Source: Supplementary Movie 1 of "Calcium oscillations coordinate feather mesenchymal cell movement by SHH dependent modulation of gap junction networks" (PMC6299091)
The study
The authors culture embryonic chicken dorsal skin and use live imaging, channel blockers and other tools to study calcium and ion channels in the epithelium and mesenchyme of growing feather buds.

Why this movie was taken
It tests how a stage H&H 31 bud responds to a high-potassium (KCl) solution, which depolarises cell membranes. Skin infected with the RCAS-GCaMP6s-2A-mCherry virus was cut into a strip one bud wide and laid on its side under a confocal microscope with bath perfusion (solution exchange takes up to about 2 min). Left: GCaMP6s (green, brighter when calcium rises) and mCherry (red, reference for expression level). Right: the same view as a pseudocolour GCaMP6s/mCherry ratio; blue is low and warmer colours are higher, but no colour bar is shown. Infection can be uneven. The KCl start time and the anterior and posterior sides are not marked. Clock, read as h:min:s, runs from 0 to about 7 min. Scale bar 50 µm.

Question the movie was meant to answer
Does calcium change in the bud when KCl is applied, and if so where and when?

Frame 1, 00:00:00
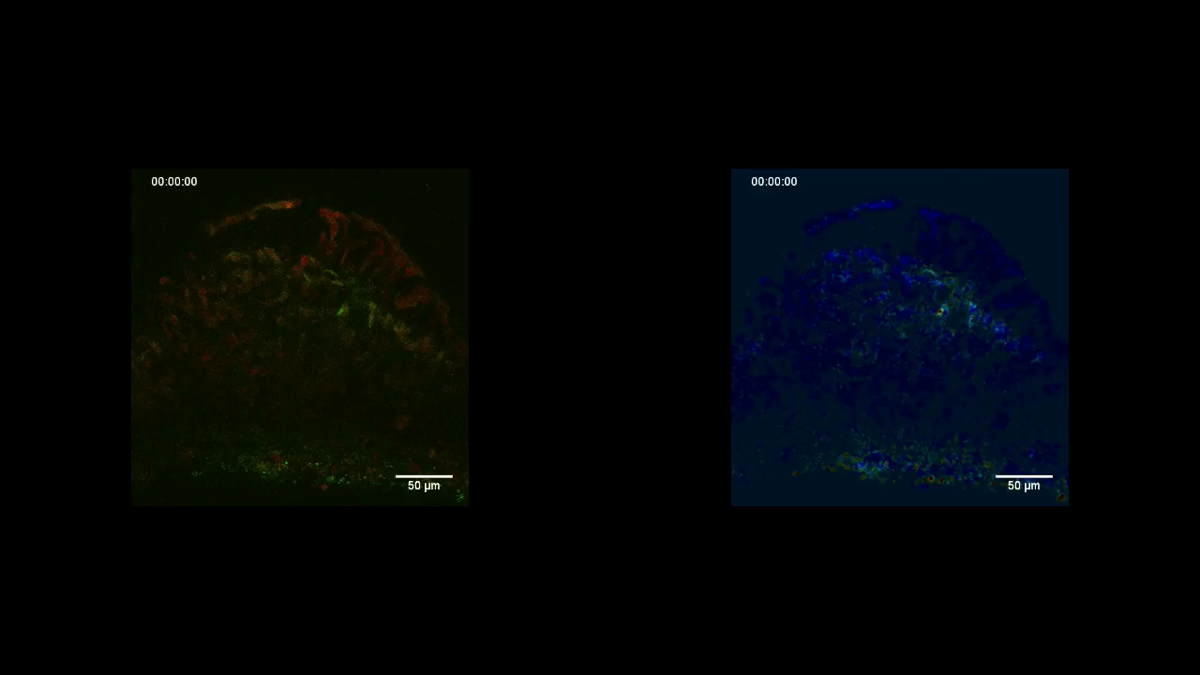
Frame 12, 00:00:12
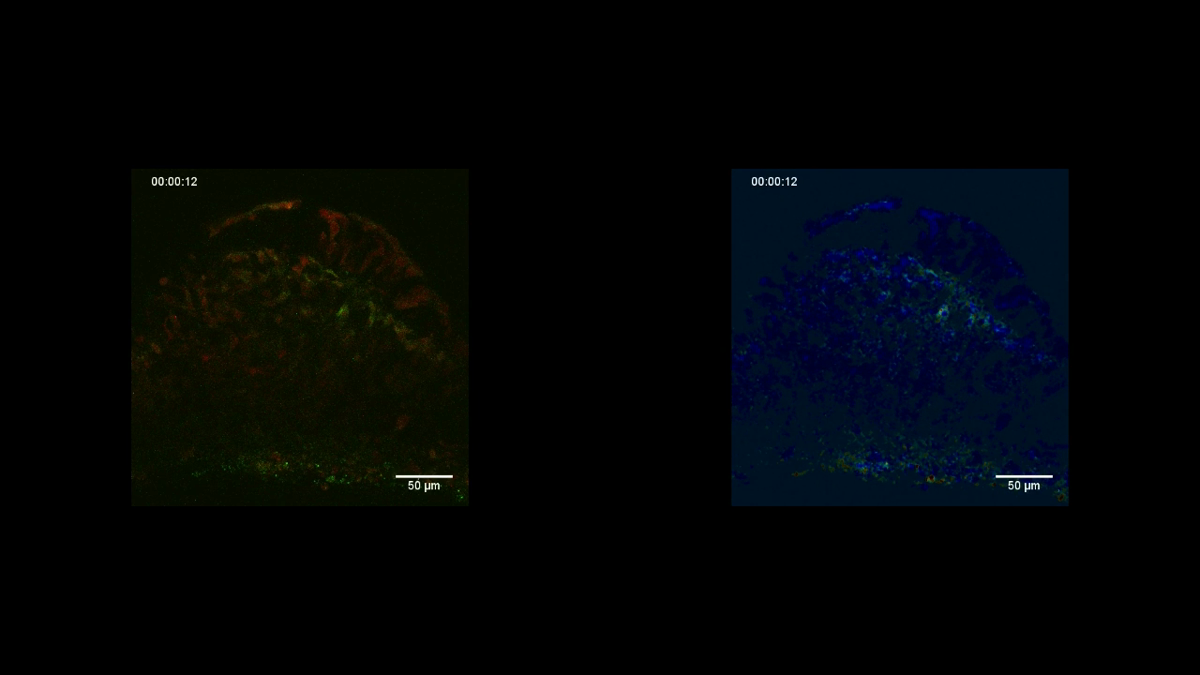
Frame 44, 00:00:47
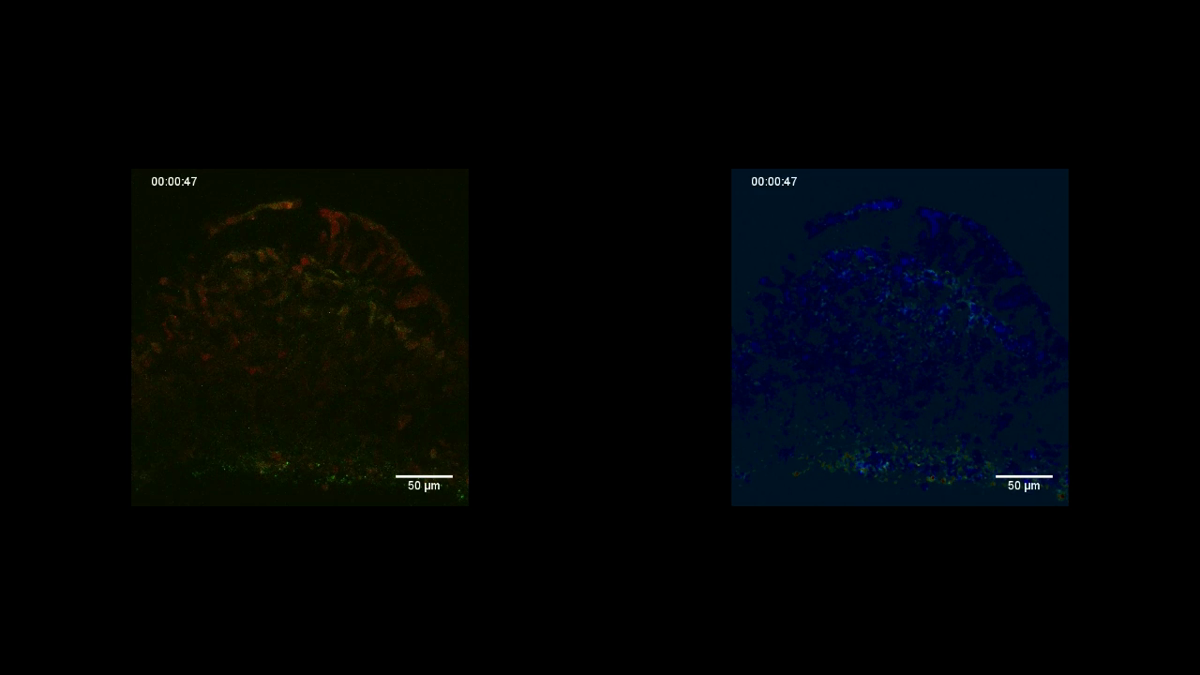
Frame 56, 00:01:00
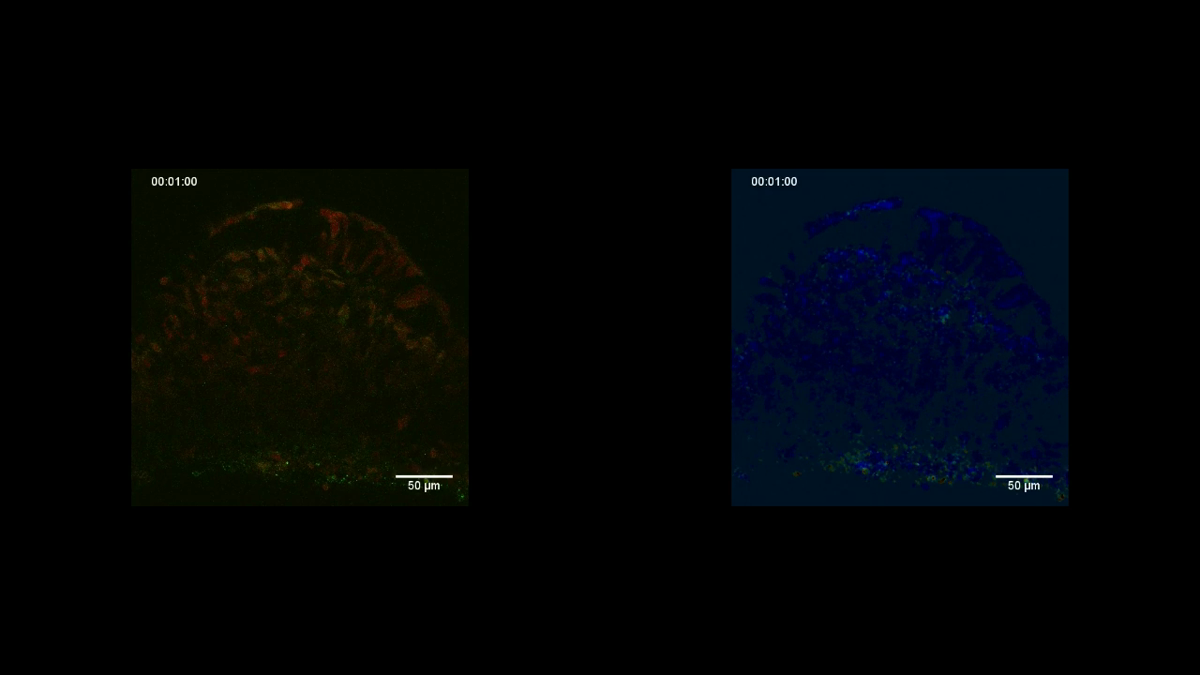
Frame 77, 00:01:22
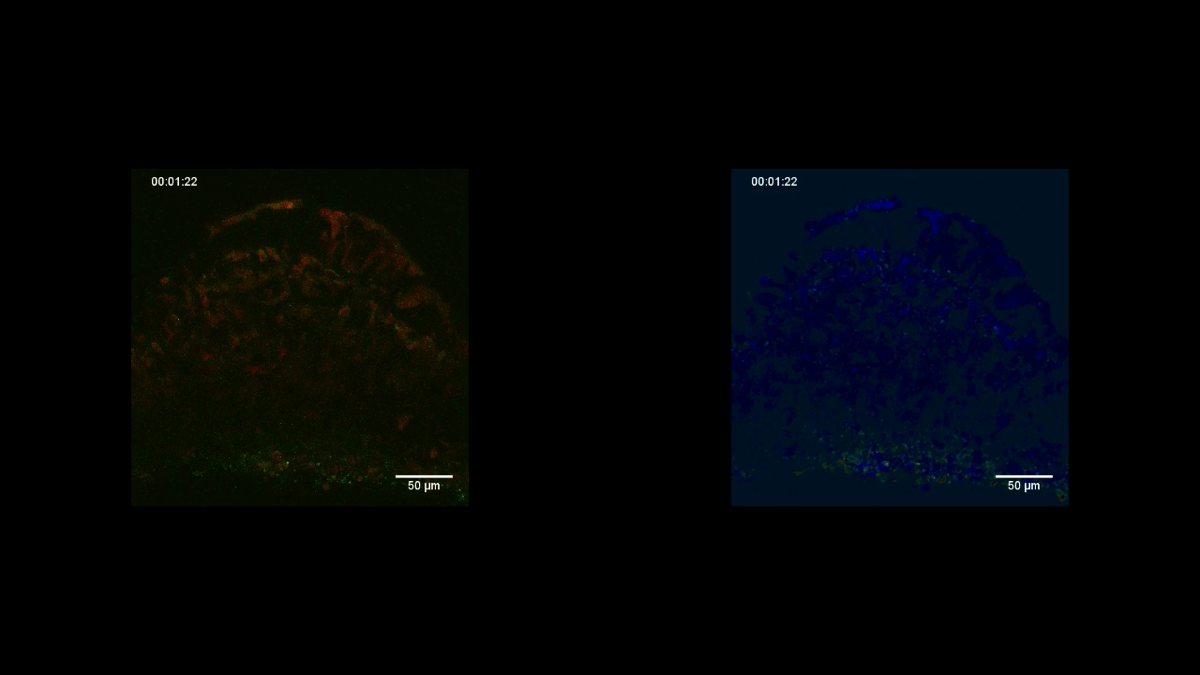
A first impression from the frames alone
The cell groups already raised at the start are the same ones that later respond to KCl. Seen: the group raised at 0:00 to 0:47 (upper-edge band, deeper hot site, lower flank, weaker core and subapical points) goes quiet by about 1:15. The same pattern returns from 2:50 to 4:28 under KCl. Established: excitability depends on channel density, resting voltage and coupling. Inference: this shoulder may be a standing excitable domain that can be triggered by more than one disturbance, so KCl may reveal a prepattern. It could also be the region with the best GCaMP6s signal, although mCherry-labelled epithelium and opposite flank stay low.

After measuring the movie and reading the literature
In one bud, early-active cells respond to KCl
In one of four filmed feather buds, the patch of inner tissue whose calcium was already high when filming began fell quiet within about 75 seconds, and largely the same patch, down to a scale of a few micrometres, lit up again after potassium was added; why it was high at the start is not known.

The tests that would settle the meaning are missing: no saturating reporter control, mock solution switch, long baseline or second stage 31 bud. Fine-scale repetition was tried in three later-stage strips and found in none. What follows concerns one bud.

When this bud was first imaged, mesenchyme beneath one shoulder already had high calcium. Raw GCaMP in the right flank fell from 9.7 to 5.4 by 80 s, while mCherry (10.9 to 11.1) and the overlying epithelium (3.45 to 3.40) stayed flat, so bleaching, focus or lamp warm-up do not explain it. KCl, labelled from about 2:00 to 4:00, raised the same flank to 11.3; the opposite flank rose by only about one unit.

The first reader's overlap holds. With separate baselines and drift correction, early and KCl maps correlate at 0.82 over 617 tiles of about 7 µm, and at 0.65 once mCherry, baseline green and position are removed; displaced maps never exceed 0.19. Of the 62 strongest early tiles, 45 are among the 62 strongest KCl tiles, where six are expected. The match goes from 0.08 just before the response to 0.83 at its rise. It is not identity: an apical site and the lower flank respond to KCl far beyond their early level, a few left-side sites do the reverse, and early timing does not predict KCl timing.

Cause is untested. Tiles matched for mCherry differ 3-6 fold between flanks in both episodes, which argues against sensor amount, but the authors cannot exclude damping by uneven sensor. The early state may be spontaneous or due to handling, as medium was exchanged right before imaging. An earlier KCl exposure is less likely, because the early fall ends by 76 s and the KCl fall from the same level takes over 110 s, but it is not excluded. In dissociated cells the paper finds higher resting calcium with smaller KCl rises, the opposite direction.

The other strips lack an early group episode, so they test the rule weakly. All three repeat a coarse pattern: the more KCl-responsive flank starts with the higher ratio, which fits either excitability or reporter bias.

The paper plots the early fall in Fig. 2b without comment and reports the posterior KCl response, posterior-distal Connexin-43 and STIM1, and later slow waves starting there. Passages read do not link the two maps. Stable responder cells are known in islets. I rate this a real single-bud overlap, a new case of a known kind, with the prepattern reading open.

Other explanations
1. Reporter gain or optical access gives the same map for any calcium rise (about 25%). For: the higher-ratio flank is the KCl flank in all four strips; authors say mCherry is often higher anteriorly and cannot exclude damping by excess sensor; within the right flank r is 0.84. Against: match survives mCherry and baseline green; mCherry-matched tiles still differ 3-6 fold; left and right thirds have similar red (13.8, 11.7); reliable KCl-only and early-only sites. Decisive test (ionomycin) absent.
2. Tail of an unrecorded earlier KCl exposure (about 15%). For: nothing is known before frame 1; half-times are close (47 and 42 s). Against: the early fall reaches baseline by 76 s, while the KCl fall from the same level (223 s) is still 0.7 at 337 s; the early map resembles the KCl rise and peak (0.83, 0.81) more than its tail (0.54, 0.35), although low amplitude lowers the latter.
3. Spontaneous transient, or response to the Ringer's switch, perfusion start or mounting: these are alternative causes inside the best explanation, and the movie cannot separate them. The paper's fast transients average about 24 s; slow ones start posterior-distally, at H&H 34-35.
4. Bleaching, focus, drift, display scaling, splicing (about 5%): flat mCherry and epithelium, registration, raw left panel used.
5. Shared-baseline artefact (about 2%): separate baselines; noise control -0.01 here. The same noise control was not clean in Movie 2 (0.21), so Movie 2 values are less trustworthy.

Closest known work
PMC6299091 (source, opened; nearest): reports the posterior KCl response in this movie, plots the early fall, and reports posterior-distal origin of slow spontaneous waves at later stages; says tissue-wide synchronised oscillations were not seen until mesenchymal gap junctions rose. Left as new: the fine-scale overlap of early and evoked maps in one H&H 31 bud.
PMC9506623 (opened): islet first-responder cells keep location over repeated glucose (35% the same cell, 35% the nearest neighbour) and have high membrane excitability. Same: the same local cells lead repeated calcium responses. Differs: tissue, stimulus, timing rather than amplitude.
PMC11161087 (opened): gap junctions in feather patterning; retrieved passages contain no calcium imaging.
Other searches gave nothing closer (titles and abstract openings only).

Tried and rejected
Bleaching, focus or illumination onset (epithelium and mCherry flat); drift; shared-baseline correlation; coarse gradient alone (position removed, spatial-shift null); mCherry level alone (partial r, matched bins). Came out against the finding: 'exactly the same cells' (reliable KCl-only and early-only sites); early loss predicting KCl timing (rho 0.14); fine-scale repetition (0 of 3 strips). The 87% overlap of active tiles must be read against a 58% base rate. The reader's background note that KCl start is unmarked is wrong: a label is on screen about 2:00-4:00.

